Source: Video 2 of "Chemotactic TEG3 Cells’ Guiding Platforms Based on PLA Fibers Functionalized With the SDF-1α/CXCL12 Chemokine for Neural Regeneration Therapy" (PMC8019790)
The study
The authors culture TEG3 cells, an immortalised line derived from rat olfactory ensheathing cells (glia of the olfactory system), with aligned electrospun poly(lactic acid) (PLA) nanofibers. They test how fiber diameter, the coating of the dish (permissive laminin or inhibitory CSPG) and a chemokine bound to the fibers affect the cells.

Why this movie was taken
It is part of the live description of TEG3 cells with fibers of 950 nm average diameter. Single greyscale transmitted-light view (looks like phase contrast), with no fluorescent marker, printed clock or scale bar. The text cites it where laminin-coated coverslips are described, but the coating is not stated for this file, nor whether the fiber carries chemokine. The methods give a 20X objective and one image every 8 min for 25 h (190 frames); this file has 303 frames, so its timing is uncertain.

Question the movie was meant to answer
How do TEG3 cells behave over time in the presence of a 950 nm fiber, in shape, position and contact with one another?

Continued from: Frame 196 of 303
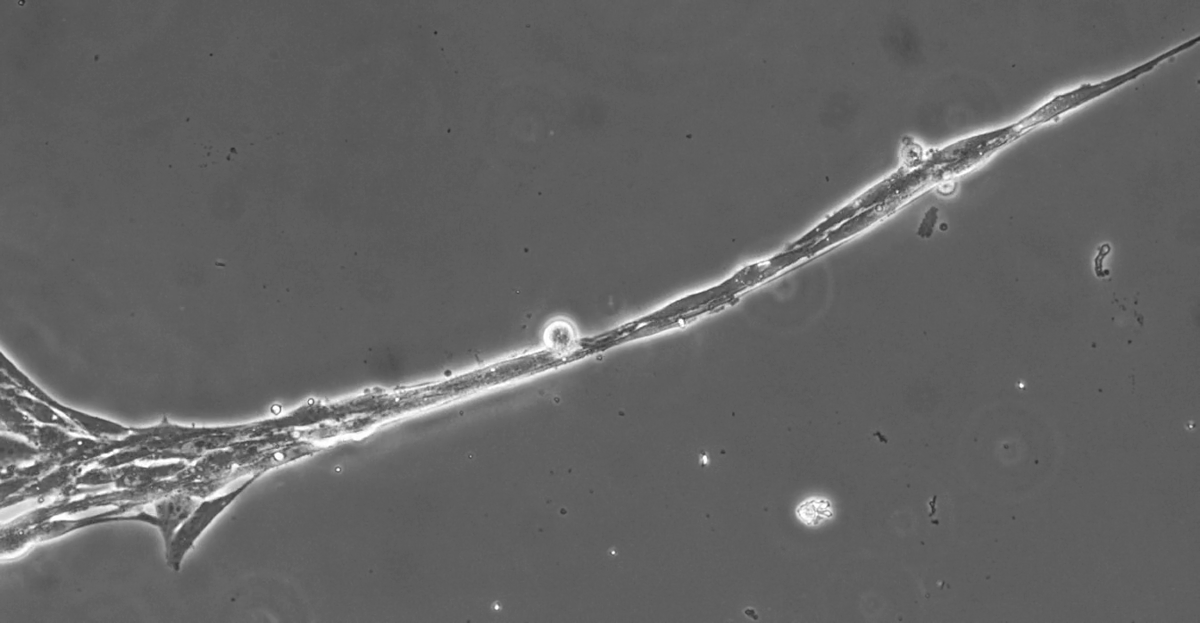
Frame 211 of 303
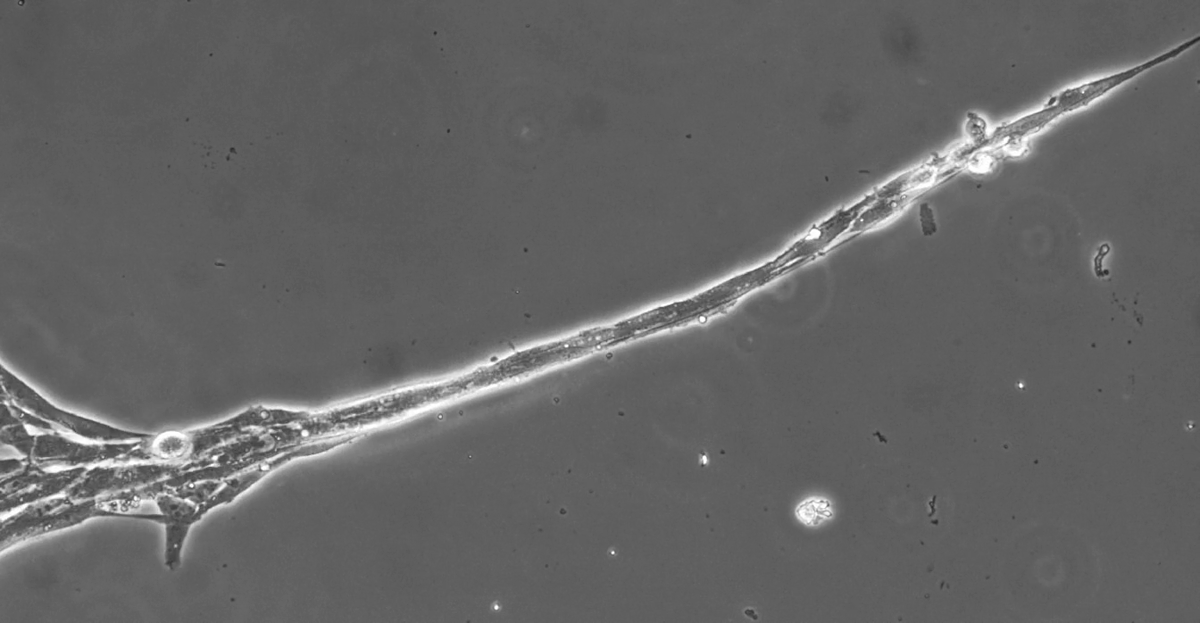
Division now reaches the front of the cord, among cells that are still advancing along the fiber. The sphere midway along, left open in my last note, elongates, splits into two bodies lined up with the cord and flattens within a few frames, so it was mitotic. Soon afterwards a cell beside the two refractile ones rounds up, and a neighbour just ahead follows. The first becomes a pair along the cord, its rear member already flattening; the second has probably divided too, but crowding hides which bodies are daughters. All stay on the cord. In other cells, mitosis weakens grip on the matrix but strengthens adhesion to neighbours (PMC10104879), which would hold a rounded cell in place here.

The beaded cell moves forward, then stalls, still vesiculated and attached. Its paler companion also stays attached, so I see no sign of the detachment I suspected.

At the rear, the slender strand shared with the dish anchor draws up into the cord, while the foot stays fixed as a short, narrow stub. Late on, a cluster of small refractile vesicles appears suddenly in a gap beside the anchor's base, probably blebs or fragments of a dying cell. At the upper margin another cell rounds up; its outcome is open.

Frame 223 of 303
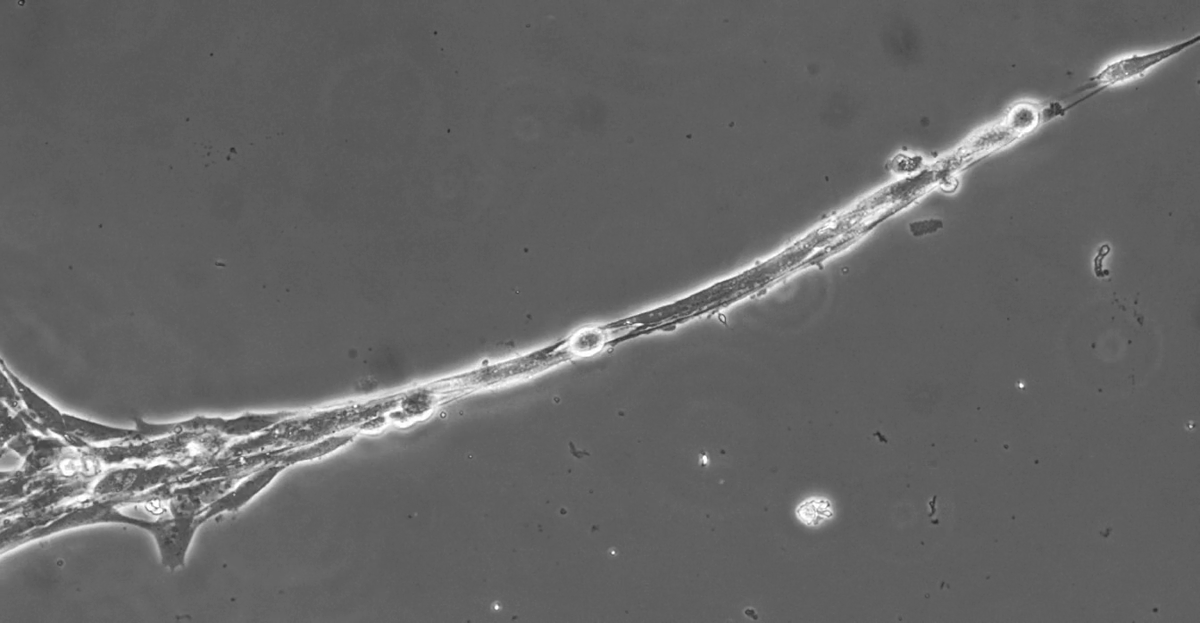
The group's front begins to separate from its leading cell, while division continues behind it. A neck forms early behind the leading spindle; near the end, over two or three frames, it gives way to slender strands along the fiber. Over the same frames the cell at the end of the thick cord brightens and becomes round, so it probably withdrew its own leading part as it rounded for mitosis, leaving retraction strands. Traction by the leader would also stretch this junction, and contact may not be fully lost.

The sphere left open at the rear splits and flattens, confirming mitosis. A cell behind the refractile ones does the same on the lower flank, and another on the lower margin nearer the rear forms a pair. A further rear pair and a midway sphere appear late.

The vesiculated cell now slides rearward, more like a dying passenger than a migrating cell. The dish anchor's base broadens around its fixed foot, and the vesicles beside it have condensed into one small, lobed, refractile body.

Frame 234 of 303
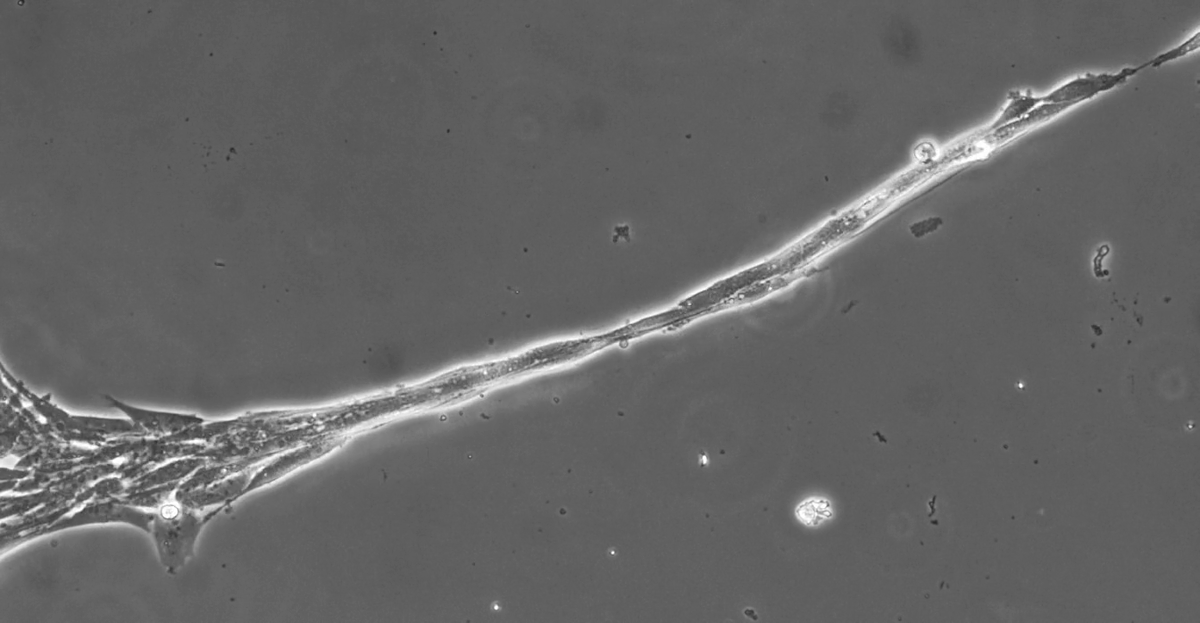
The gap behind the leader is being refilled by cells re-extending along the fiber after mitosis. The sphere at the blunt front splits into two bodies in line with the cord, and these flatten over the next few frames, confirming the mitotic rounding I proposed. Ahead of them, dark cytoplasm spreads along the strand left on the fiber, slowly at first; late on, two low, spread bodies replace the blunt front, probably daughters, with residual adhesions likely guiding them. The leader moves almost out of view, yet the thin strand toward it persists, so I see no clean break.

The midway sphere also divides and flattens, and the rear pairs merge back. With few rounded cells left, the cord becomes smooth and slender again.

The vesiculated cell edges forward and shrinks to a compact sphere, so its rearward slide did not continue; it may still be dying. At the rear, a pointed protrusion grows from the upper margin. The small refractile body at the base of the dish anchor becomes rounder. It is only about half as wide as a mitotic sphere and formed from vesicles, so it is more likely a dying cell or fragment than a dividing one.

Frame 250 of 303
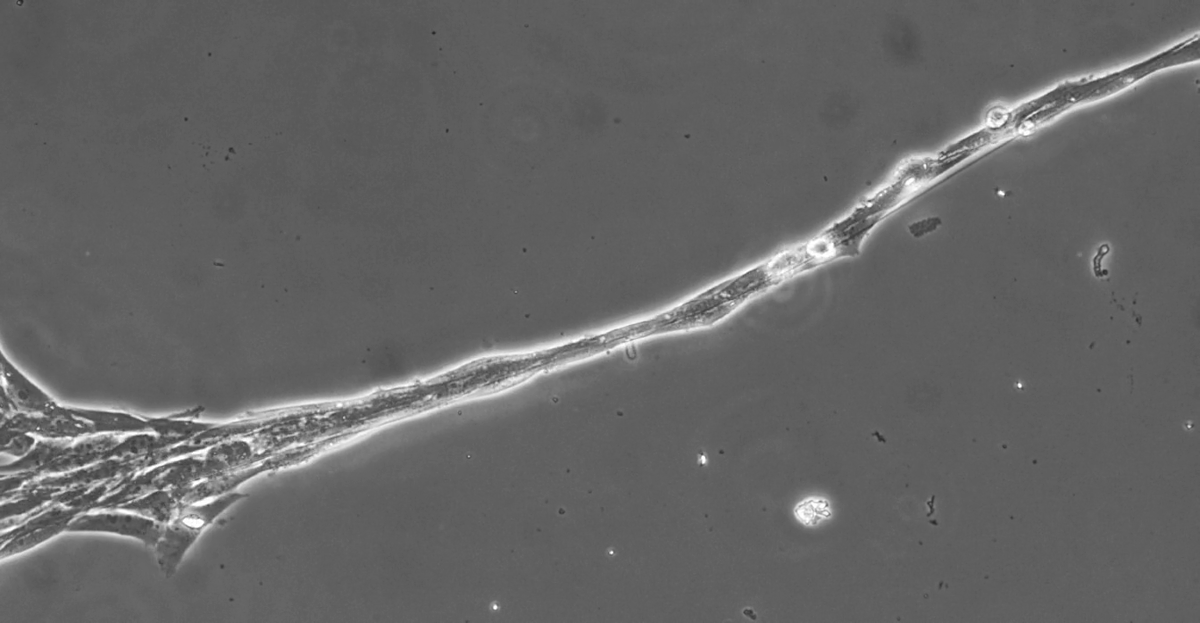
The cells close the gap behind the leader by advancing together. The two low bodies that replaced the blunt front, probably daughters, elongate and move out along the fiber, mostly early, with neighbours close behind. By the end a continuous band of cells reaches the limit of view, so the neck was a temporary thinning during mitosis rather than a lasting break, at least in the part we can see.

Behind them, another cell rounds into a sphere, splits into two bodies in line with the cord, and the rear one is already flattening. A bulge ahead of it appears late and could be the next rounding, its outcome open. Inside the broad rear, a cell that stays low shows a straight bar across its middle, probably chromosomes at metaphase, then parts into two bodies on either side of a bright cleft: another mitosis, without the bright sphere seen at the cord's edges.

The vesiculated cell and its companion both shift forward, the first faster late on. Neither detaches, and they are probably carried by moving neighbours.

On the upper margin at the rear, the pointed protrusion directed backward draws in while another extends forward beside it, so cells there change direction of probing. The dish anchor keeps its foot while a pointed forward edge sharpens, as expected under tension. The small body at its base becomes oval and lobed, with no daughter pair.

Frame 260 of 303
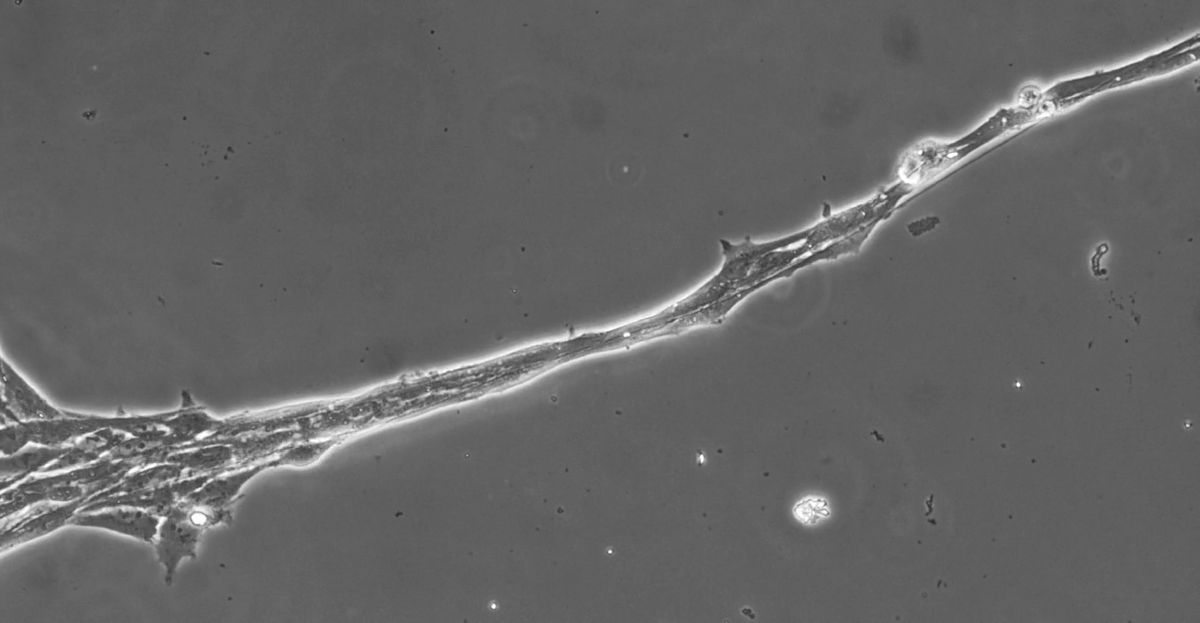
The dividing cells re-attach and widen the cord locally while its advance continues. The earlier pair flattens first, its forward daughter soon losing its round outline too. The bulge ahead of them becomes a sphere, stays round for most of the interval, then splits late into two bodies that begin to flatten, confirming mitosis. This pair first lies oblique to the cord, then more nearly along it, perhaps pulled into line as adhesions re-form.

Where the earlier daughters spread, lengthwise gaps open and a thin, pointed protrusion reaches onto the dish from the upper margin, then quickly shortens. A re-spreading daughter or a neighbour could be probing there, but the dish apparently gives it no lasting hold.

The vesiculated cell and its companion again shift forward, still attached. At the rear, the dish anchor loses its pointed forward edge and becomes ragged, though its foot persists. The small body at its base is round and refractile again; with no daughters seen, it may be dying rather than dividing.

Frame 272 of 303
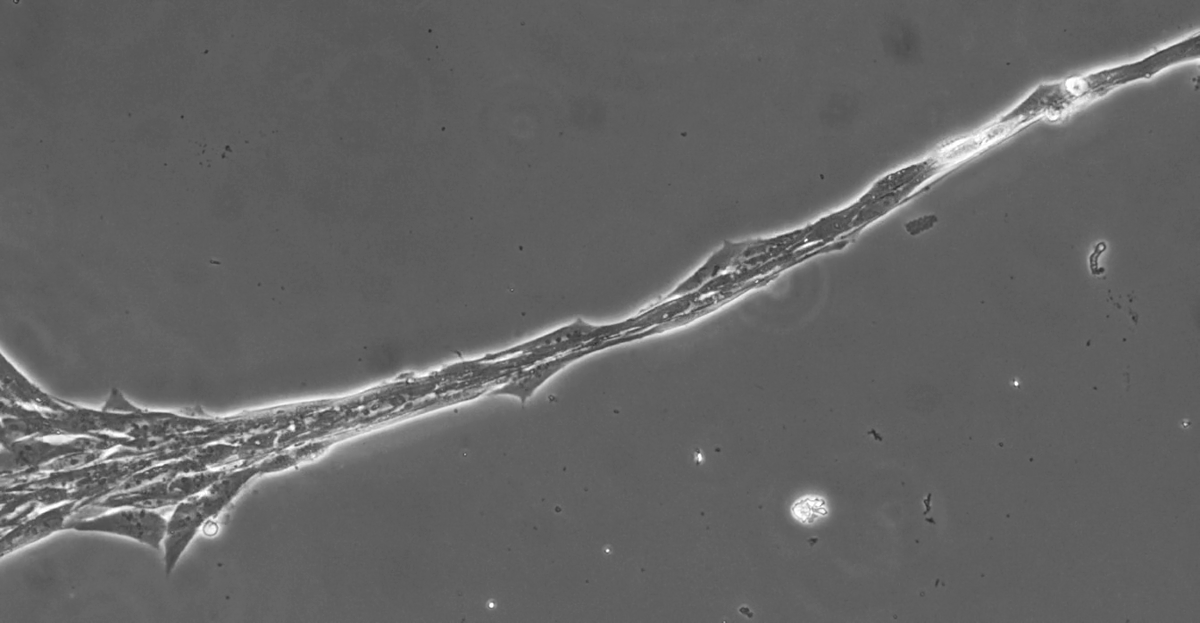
The newly divided cells regain the spindle shape the fiber favours, and the cord behind them narrows. The forward pair, oblique in my last note, swings into line early; its rear body stays round a little longer, then both stretch into a long, still refractile strip. Renewed adhesion along one axis, helped by neighbours, probably does this. Just behind, the widened stretch of earlier daughters draws in, and its lower flank smooths.

On the lower margin near the rear, a cell rounds up quickly, splits into two adjoining bodies and flattens within a few frames: another mitosis without departure.

Midway along, a pointed protrusion forms late on the lower flank and persists, probably a new anchor.

The vesiculated cell stays round and late on moves ahead of its companion, so the two are not tightly bound together.

The dish anchor tightens into a sharp triangle with concave edges, as expected under tension. The small sphere at its base ends up at the anchor's outer edge, undivided, further favouring a dying cell.

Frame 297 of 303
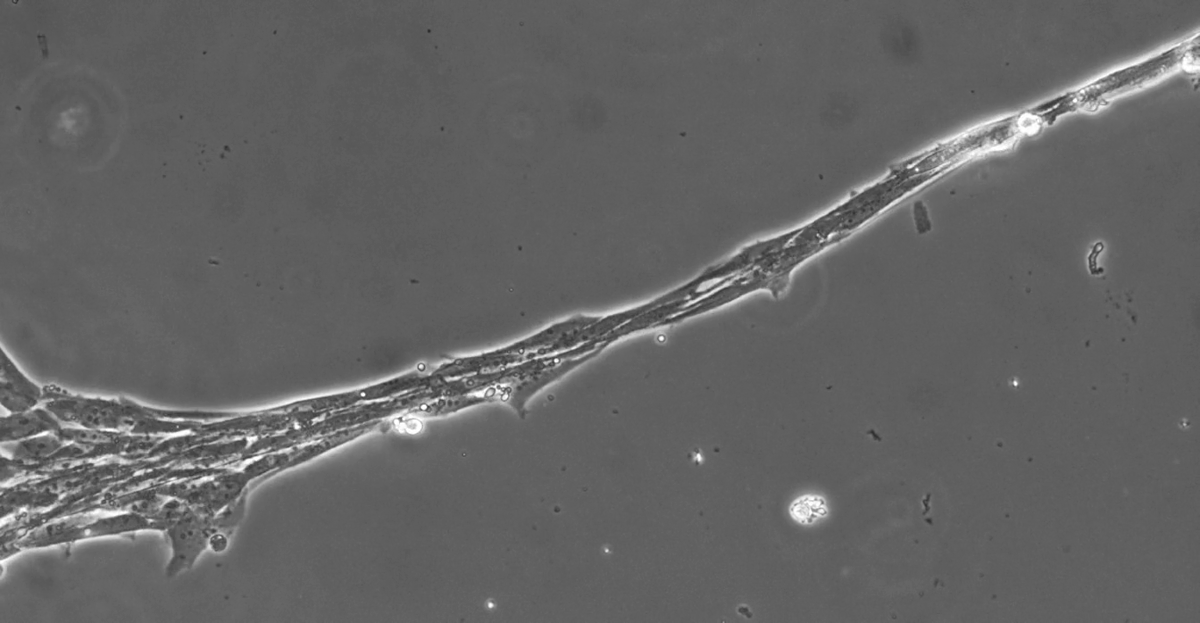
The cells keep moving outward along the fiber, and another one rounds up near the front. It becomes a bright sphere late, as the cord just ahead thins to a dark strand. This resembles the earlier neck, so a mitotic cell has probably pulled in its leading part. Near the end it elongates and is replaced by a smaller sphere with a bright, flattening body just behind it, probably two daughters. The vesiculated cell reaches the edge of view and its companion follows more slowly, both still attached.

Midway along, another cell divides in full view. It rounds, shows a straight bar across the cord's axis, probably chromosomes at metaphase, then splits into two bodies in line with the cord that flatten within a few frames. The upper flank there later smooths, while a pointed protrusion forms on the lower flank; the older spur behind it persists.

Nearer the rear, a cell at the lower margin suddenly bursts into round blebs, condenses to a bright body and then stays lobed and vesicle-rich. It never forms a clean sphere or two daughters, so death is more likely than division. Small refractile vesicles also gather near the spur.

The dish anchor keeps its foot but becomes ragged, its tight triangular outline lost. The small undivided body remains beside it, still favouring a dying cell.

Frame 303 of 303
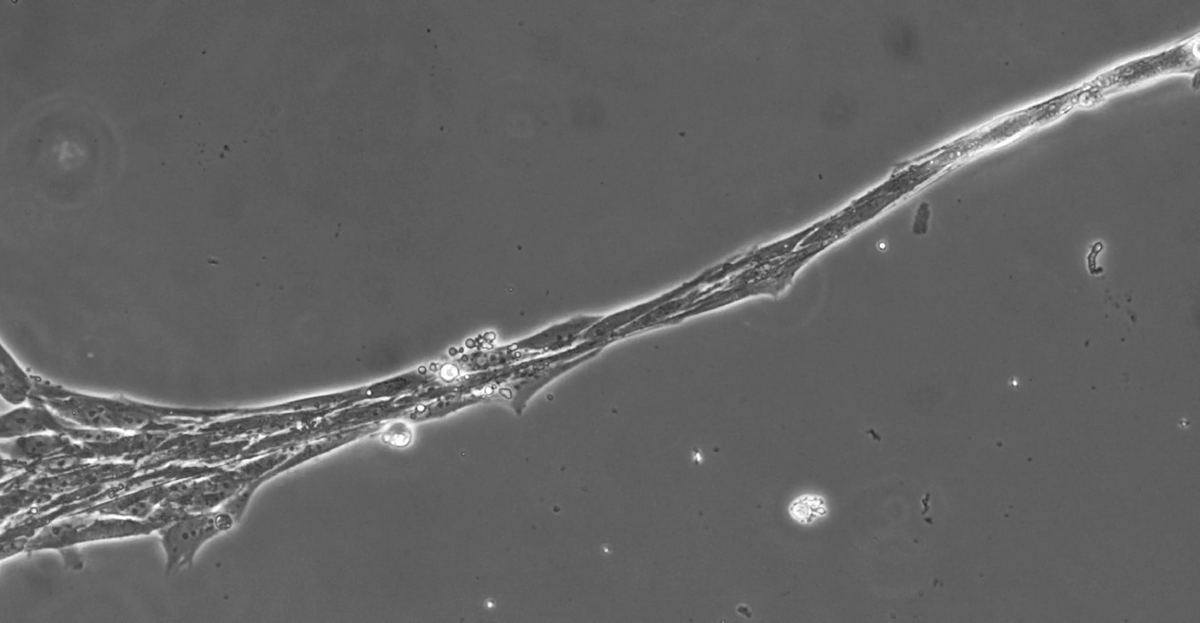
A cell on the cord's upper flank appears to die in place while its neighbours hold together. Spherical blebs burst from its margin midway through the interval, then a refractile body rounds up beside them. This fits apoptosis, in which cleaved ROCK1 drives the actomyosin contraction behind blebbing (PMC8087448), rather than the smooth rounding of mitosis. On the lower margin, the lobed cell becomes a single swollen, vesicle-rich body without dividing, consistent with death there too. Both remain attached.

Near the front, the remaining sphere quickly flattens into a refractile strip and the thinned stretch fills again. This supports temporary mitotic rounding, with the forward daughter re-spreading after the rear one. The companion cell barely moves.

At the rear, the dish anchor regains concave edges around its fixed foot, and the undivided body shifts inward.

Across the movie, TEG3 cells extend along the fiber as a cohesive group, dividing without dispersing onto the dish. Without a fiber-free or coating control, the movie cannot separate fiber preference from cell-cell cohesion.

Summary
TEG3 glia colonise the fiber as a cohesive cord. Actin-driven leading processes probably extend along it, adhesions grip it, and myosin, most active at the leading front of migrating olfactory ensheathing cells (PMC5498622), helps draw cell bodies forward while cell-cell contacts hold neighbours together. Timing is uncertain, so I use frame numbers.

At frame 1 the cells already form a tapering cord with a thin process ahead and bare fiber beyond. Until about frame 77 they mostly rearrange in place. The thick front then advances without a clear halt, more than twice as fast at frames 160–196 as at frames 77–107. The first visible division is at the rear edge of view near frame 100, two more follow at frames 125–128, and division then recurs almost to the end. Spheres become pairs that flatten back into the cord. Around frame 223 a neck opens behind the leading cell, probably because a mitotic cell withdrew its front; by frame 250 cells fill the fiber to the edge of view. An anchor to the dish forms near frame 132, probably from a daughter cell, and its foot persists to frame 303. A cluster of vesicles beside it from frame 210 and two attached cells that bleb or swell after frame 287 are probably dying.

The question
The movie answers this partly. In shape, cells are mainly spindle-like along the fiber, rounding temporarily for division. In position, the group extends outward: compare the front at frame 1 with frames 123, 196 and 250. In contact, cells slide, open gaps and thin at a neck, yet no attached cell is clearly seen dispersing onto the dish; the side anchor stays joined to the cord (frames 196, 250 and 303).

The leading edge leaves view, so its final contacts and total advance are unknown. In the paper's Video 1, isolated TEG3 cells also lie elongated along 950 nm fibers, so a cord is not needed for that shape, and in Video 3, on inhibitory CSPG, one cell withdraws from the dish onto the fiber. Neither matches this clip's cell density, and here coating and chemokine are unstated, so the movie cannot show whether the fiber, a reluctance to adhere to the dish, or cohesion confines these cells.

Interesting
1. The front starts moving some 20 frames before the first division in view and speeds up while divisions are frequent. Traction may start the spread and proliferation sustain it. The order is moderately certain, because earlier divisions could lie out of view; the causes are not known. Block division with a CDK1 inhibitor, or myosin with blebbistatin, and track nuclei.

2. Most resolved daughter pairs lie along the cord, a probable metaphase plate lies across it (frames 279–280), and one oblique pair swings into line (frames 258–265). Retraction fibers normally guide the spindle and keep a memory of cell shape (PMC7614879), so adhesion along the fiber may orient division. I am moderately sure of the alignment, though the narrow cord limits other arrangements. Label tubulin, chromosomes and paxillin, and compare cells on fibers with cells on flat laminin.

3. One dish anchor outlasts the cell that held it. Its cell rounds and divides at frames 169–176, leaving a strand to a fixed foot, and a daughter probably settles back over it by frame 184. Daughters are known to re-spread along retraction fibers (PMC7614879); repeated use of one foot to frame 303 would extend this to successive cells. I am confident of the persistent foot and the division, less so of which cell refills it. Use mosaic labelling, fibronectin and vinculin staining, and laser cutting to test tension.

